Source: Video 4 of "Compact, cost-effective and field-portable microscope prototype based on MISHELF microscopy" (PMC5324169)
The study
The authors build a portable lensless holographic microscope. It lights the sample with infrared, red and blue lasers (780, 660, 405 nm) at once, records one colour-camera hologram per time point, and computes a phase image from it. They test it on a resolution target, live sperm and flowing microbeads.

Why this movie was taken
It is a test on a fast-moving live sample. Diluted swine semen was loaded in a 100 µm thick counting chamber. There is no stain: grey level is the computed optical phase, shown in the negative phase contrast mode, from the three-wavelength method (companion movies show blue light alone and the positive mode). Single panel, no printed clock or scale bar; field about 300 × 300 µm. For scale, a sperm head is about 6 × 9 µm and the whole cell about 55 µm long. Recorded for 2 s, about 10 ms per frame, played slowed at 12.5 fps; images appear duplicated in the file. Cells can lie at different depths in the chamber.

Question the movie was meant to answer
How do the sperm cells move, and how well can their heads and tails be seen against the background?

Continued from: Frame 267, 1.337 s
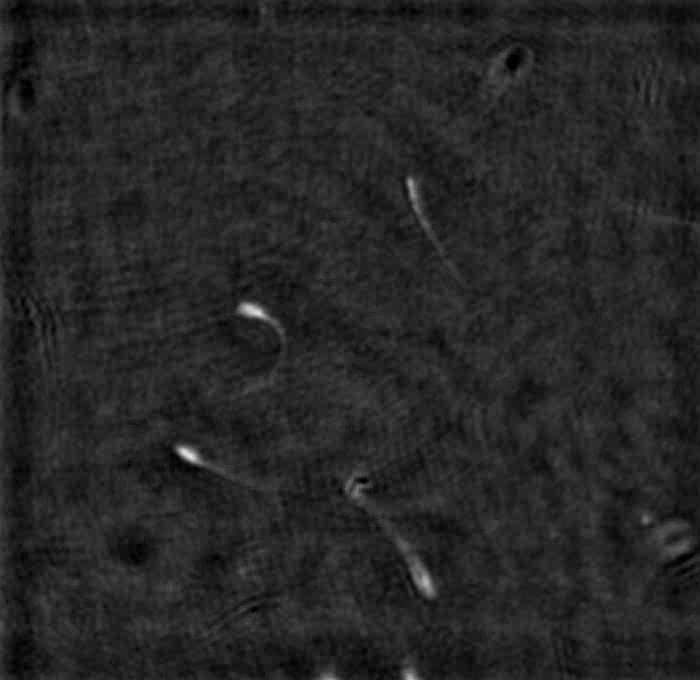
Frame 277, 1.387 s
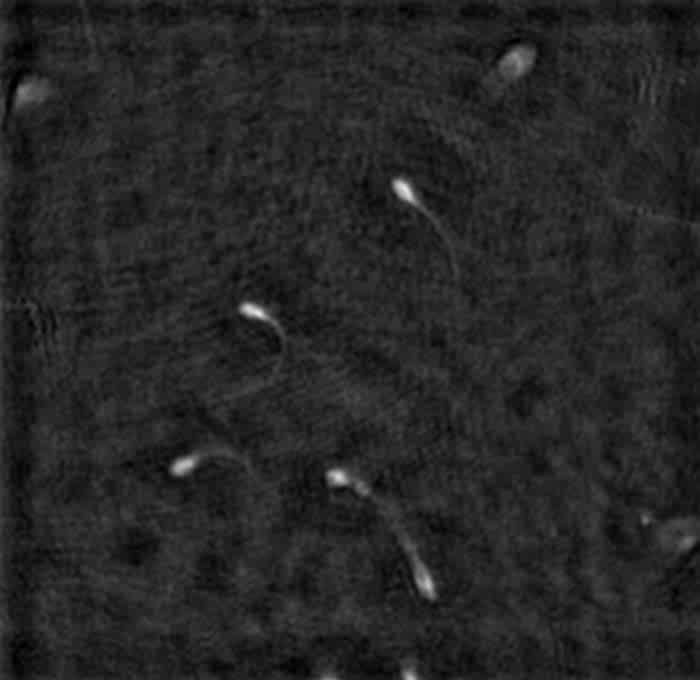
The free sperm come out of their edge-on phase while the faster flagellar beat keeps swinging their heads. The straight-tailed cell's head is still thin at 1.347 s, fills out by 1.372 s and leans by 1.387 s with its tail arched behind, so it recovers from the sliver over roughly 50 ms. The crossing cell, already broad, holds the same tilt at 1.337 and 1.367 s, about 30 ms apart, which fits the beat. Between those matching tilts it gains about 2 µm (near 70 µm/s). By 1.387 s its head tips the other way against a strongly arched proximal tail, probably recoil from a new bend.

The tethered sperm's compact dark-cored form opens through a striped stage at about 1.357 s into a bright head by 1.377 s, roughly 0.12 s after its last bright phase, so its cycle is not strictly regular. The head now lies about 10 µm beyond a lobe that stays put, bent at the neck, and the shaft behind bows, supporting an anchored cell with an active flagellum. The stationary head at the other end of the shaft stays bright. The C-shaped cell remains fixed.

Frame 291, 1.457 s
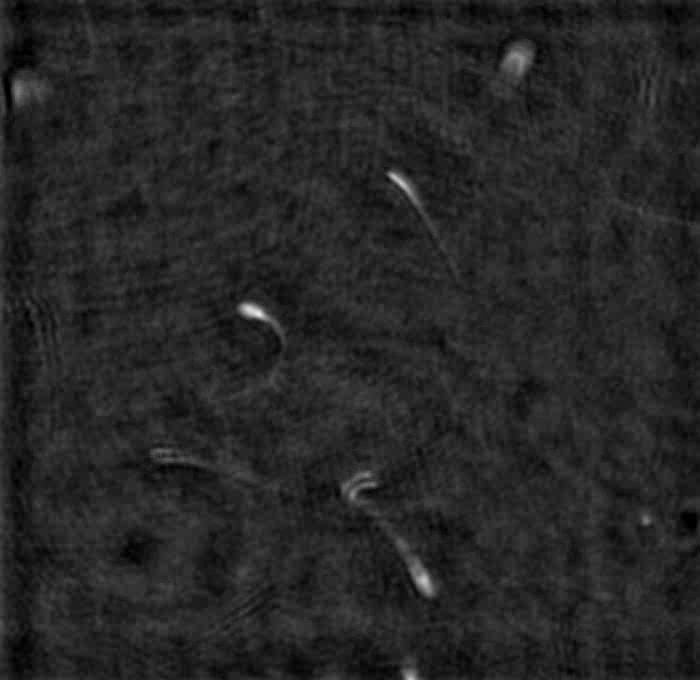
The free sperm keep beating and enter another edge-on phase of the roll or rock. The crossing cell's proximal tail arches at 1.387 and 1.417 s and straightens in between. The straight-tailed head stands most upright at 1.397 and 1.427 s. Both recoil about every 30 ms, which again fits a beat a little above 30 Hz. The crossing head is bright until 1.427 s but dark at 1.437 s and a faint slit by 1.447 s, while the straight-tailed head narrows gradually to a sliver at about 1.45 s. Both come roughly 0.12–0.13 s after their last slivers. The straight-tailed cell gains about 3 µm (near 47 µm/s).

The tethered sperm's bright head splits at 1.412 s, then sweeps sideways into a striped hook by 1.447 s while the shaft's far end stays put. This one-way sweep lasts longer than a swimmer's beat, so the cell is probably flexing about its anchor more slowly than a free flagellum beats; the stripes are probably phase error. The C-shaped cell stays fixed.

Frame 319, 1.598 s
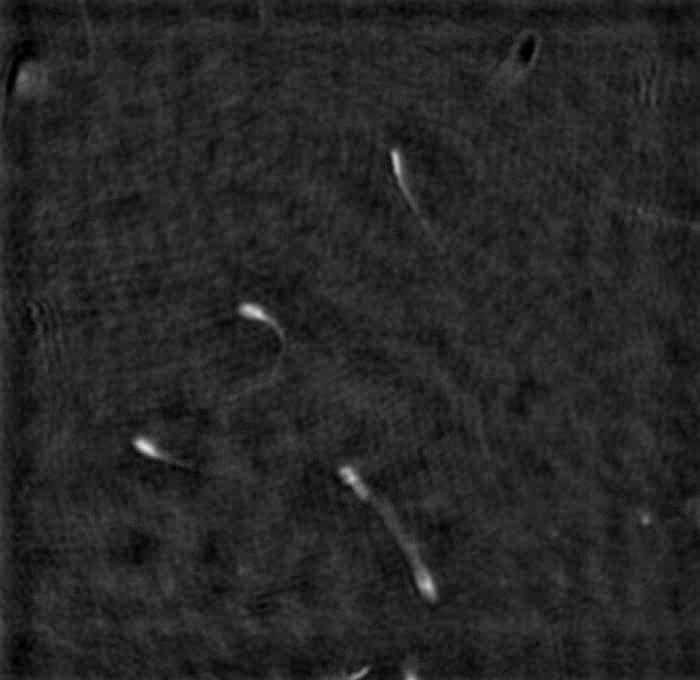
The free sperm complete another roll or rock cycle while still swimming forward. The crossing cell advances about 9 µm (roughly 65 µm/s) and the straight-tailed cell about 7–8 µm (near 53 µm/s). Both heads are broad at 1.503–1.528 s. The crossing head then dims and is nearly lost at 1.57–1.59 s, about 0.13 s after its last dark phase, yet is bright by 1.598 s. The straight-tailed head thins alongside it but stays a sliver at 1.598 s, its tail curving smoothly behind.

The tethered sperm holds its hook through 1.482 s, then realigns with its shaft by 1.503 s. That return is much quicker than the sweep into the hook, so an active bend, perhaps with elastic recoil at the anchor, fits better than uniformly slow flexing. Its beaded head flickers afterwards without advancing.

At the lower border a swimmer emerges from about 1.52 s, probably the cell glimpsed there earlier. Its head swings widely from side to side, thins to an edge at about 1.59 s as in the other swimmers, and moves at roughly 90 µm/s toward the fixed head at the border, which does not advance at all. The upper defocused swimmer gains about 4 µm as its core darkens; the C-shaped cell stays fixed.

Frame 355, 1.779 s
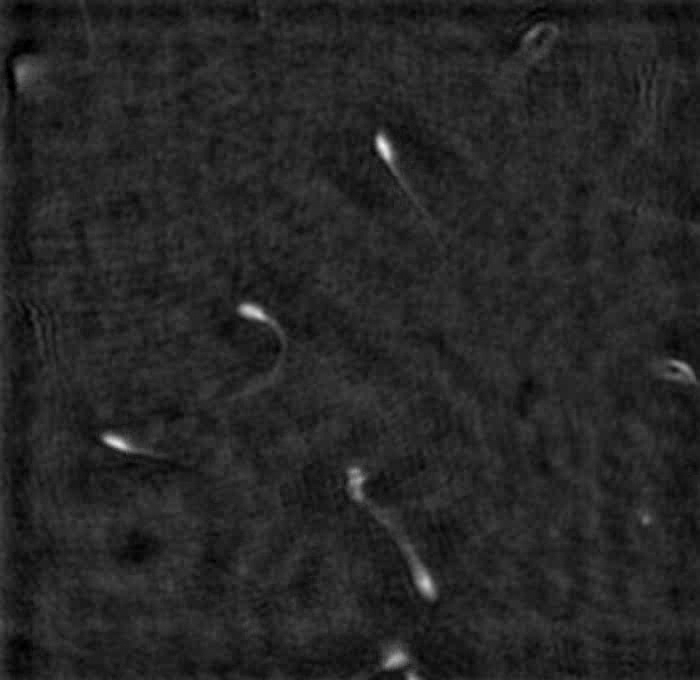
The free sperm keep beating and rolling or rocking forward. The crossing cell advances about 12 µm (near 68 µm/s) and the straight-tailed cell about 9 µm (near 50 µm/s). The straight-tailed head fills out by 1.628 s, breaks into a dark-lined sliver at 1.688 s and is broad again by 1.749 s. The crossing head only dims and blurs at 1.68–1.70 s, roughly 0.11–0.12 s after its last near-disappearance, so the depth of its dimming varies between cycles, perhaps because roll angle and focus change together.

The tethered sperm's head flips between lining up with its shaft (1.598, 1.658, 1.749 s) and bending upright (1.628, 1.688–1.719, 1.779 s), while the far end stays put. Switches within about 30 ms favour an active, beating flagellum over slow flexing.

At the lower border, the new swimmer advances about 17 µm (near 90 µm/s) with large head swings and closes on the fixed head there; contact or overlap at different depths cannot be distinguished. A new swimmer enters from the right margin near 1.65 s, turning dark-cored by 1.749 s. The C-shaped cell stays fixed.

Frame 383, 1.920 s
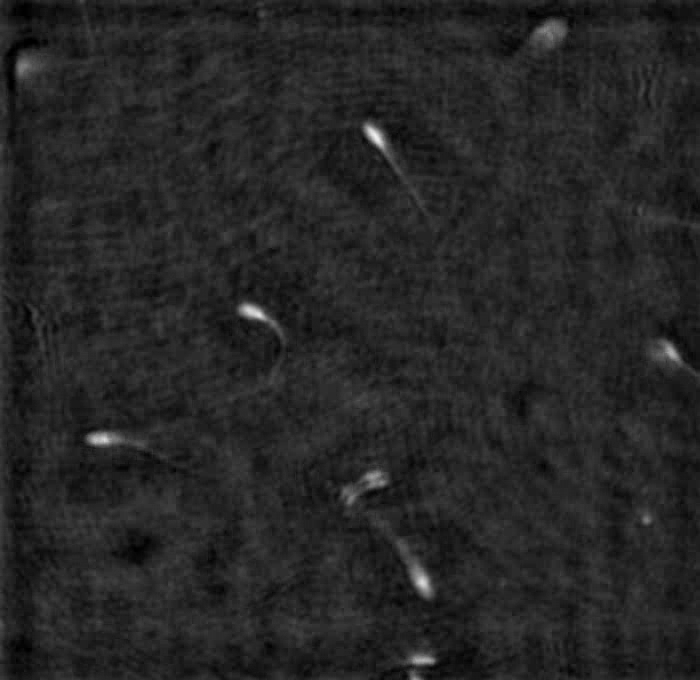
The free sperm complete another roll or rock cycle and keep swimming, the crossing cell gaining about 8 µm (near 56 µm/s) and the straight-tailed cell about 6 µm (near 45 µm/s). The crossing head almost vanishes at 1.81–1.82 s, roughly 0.12 s after its last dimming, and is bright again by 1.849 s. The straight-tailed head is narrow from 1.81 to 1.85 s and thinnest near 1.83 s, about 0.13 s after its previous sliver. The two cells remain nearly in step, only about 20 ms apart, as expected if they roll at almost the same rate.

The tethered sperm lines up with its shaft at 1.824–1.849 s, then folds over into a striped hook by 1.894–1.920 s, much like the one near 1.45 s. Its far end stays put, so its flagellum probably still generates bends that the attachment turns into flexing instead of travel.

The right-margin swimmer advances about 10 µm; its head darkens near 1.80 and again at 1.87–1.89 s. At the lower border the swimmer gains about 13 µm and passes over or beside the fixed head without slowing, so that cell neither captures nor visibly hinders it. The C-shaped cell stays fixed.

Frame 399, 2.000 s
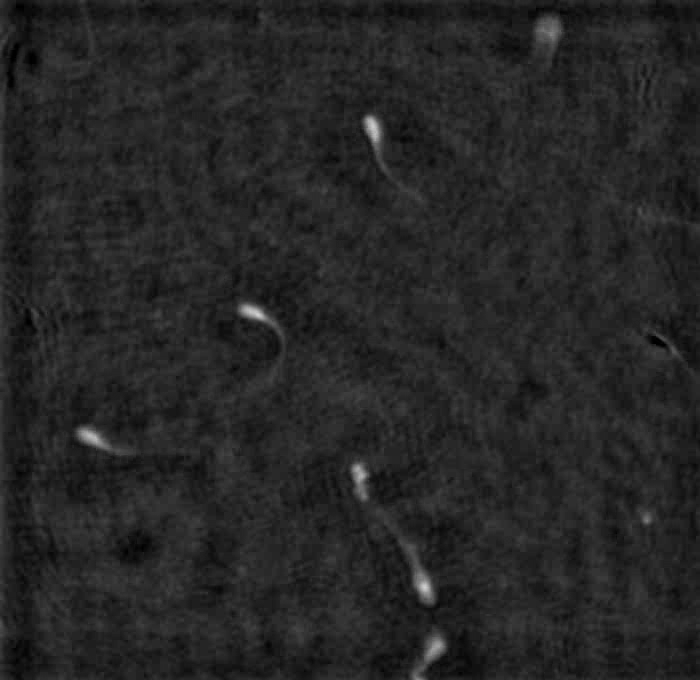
The free sperm keep beating forward to the end, the crossing and straight-tailed cells each gaining about 4–5 µm. The crossing head fades at 1.93–1.95 s, roughly 0.12–0.13 s after its last near-disappearance, and is bright again by 1.960 s. The straight-tailed head stays narrow from 1.93 to about 1.975 s, filling briefly at 1.94 s, and is broad above an S-curved tail by 2.000 s. This is one edge-on phase interrupted by a beat, and earlier slivers flickered in the same way. Over the whole 2 s this head thins every 0.127 s on average and leans to opposite sides at successive slivers, a cycle of about 0.255 s. That fits steady rolling at nearly 4 turns per second, with about nine beats per turn, better than rocking about one face.

The tethered sperm's hook unfolds by 1.945 s, then its head only rocks slightly while the far end holds. The lower-border swimmer, now beyond the fixed head, swings its head from crosswise to upright, probably by its flagellum's thrust. The right-margin head darkens at 2.000 s, about 0.11 s after its last dark phase. The C-shaped cell never swims.

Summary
Each boar sperm is driven by a dynein-powered flagellum whose bends push it through fluid where viscosity dominates, so only cells that turn bending into thrust advance. From 0.000 to 2.000 s, the straight-tailed cell swam about 95 µm at a steady 40–55 µm/s once head swing is averaged out. The lower crossing cell covered about 130 µm (55–75 µm/s), overlapping a fixed body at 0.25–0.45 s and clear of it by 0.603 s. Both heads recoiled about every 30 ms, a beat near 35 Hz. Their flat heads turned edge-on about every 0.127 s, 16 times in the straight-tailed cell. That cell leaned to opposite sides at successive edge-on views, so it probably rolls at nearly 4 turns per second. Defocused sperm swam at other depths, and one entering at the lower border was fastest, near 90 µm/s, passing a fixed head without slowing.

Not every sperm progressed. The C-shaped cell kept its head and main bend fixed throughout. A head-like body, probably a tethered sperm, flexed about a fixed attachment from the first frame and folded into hooks near 1.45 and 1.90 s, so beating without freedom gave movement but no travel.

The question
The movie largely shows how the cells move: progressive swimmers travel head first along gently varying paths, with side-to-side head recoil and regular head flattening, alongside fixed and tethered cells (0.000, 0.603, 1.387, 2.000 s). Focused heads stand out well, and proximal tails are readable, as in the arched tail at 1.387 s and the curved one at 2.000 s. Tails are several times fainter than heads, distal tails often fade, and out-of-plane heads become blurred or ring-like (1.055 s). Head phase also fails when heads turn edge-on, giving slivers or dark cores (0.583, 1.055, 1.317 s). Bend travel along the whole flagellum and true three-dimensional speed are therefore unresolved, and the sense of rolling is not visible. In the companion movies of the same 2 s, blue light alone shows the same dark-cored heads on a visibly more uneven background with fainter tails, so the three-wavelength method improves the background but does not cure the head failures.

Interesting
1. The C-shaped sperm holds one bend for 2 s. Its axoneme may be locked, by ATP loss or calcium-induced arrest, or the cell may be dead or damaged. I am confident it is non-propulsive, but not why. Viability staining, calcium imaging, and demembranation followed by ATP reactivation would separate these.

2. The flexing body and the stationary cell it joins span about 70 µm, longer than one sperm, with that cell's own head at the opposite end. The body is nearly as bright as a head and far brighter than a flagellum. They may be two attached sperm (early agglutination), two overlapping cells, or one sperm with a coiled tail end. I moderately favour two. Refocusing through depth, DNA and membrane dyes, and gentle flow would show head number and real attachment.

3. The straight-tailed sperm's recoil is largest when its head is broad and reverses sign each half-turn, so its beat probably lies near the flat plane of the head and turns with the whole cell, about nine beats per turn. This favours full rolling over rocking about one face; confidence is moderate, at about three images per beat. Mouse sperm instead alternate clockwise and counterclockwise rolls (PMC6023239), and in bull sperm rolling lets an asymmetric beat still give progressive swimming (PMC8387022). Faster three-dimensional holography, tracking an off-centre head label, would show the sense of rolling, and higher viscosity would test how roll rate depends on the beat.

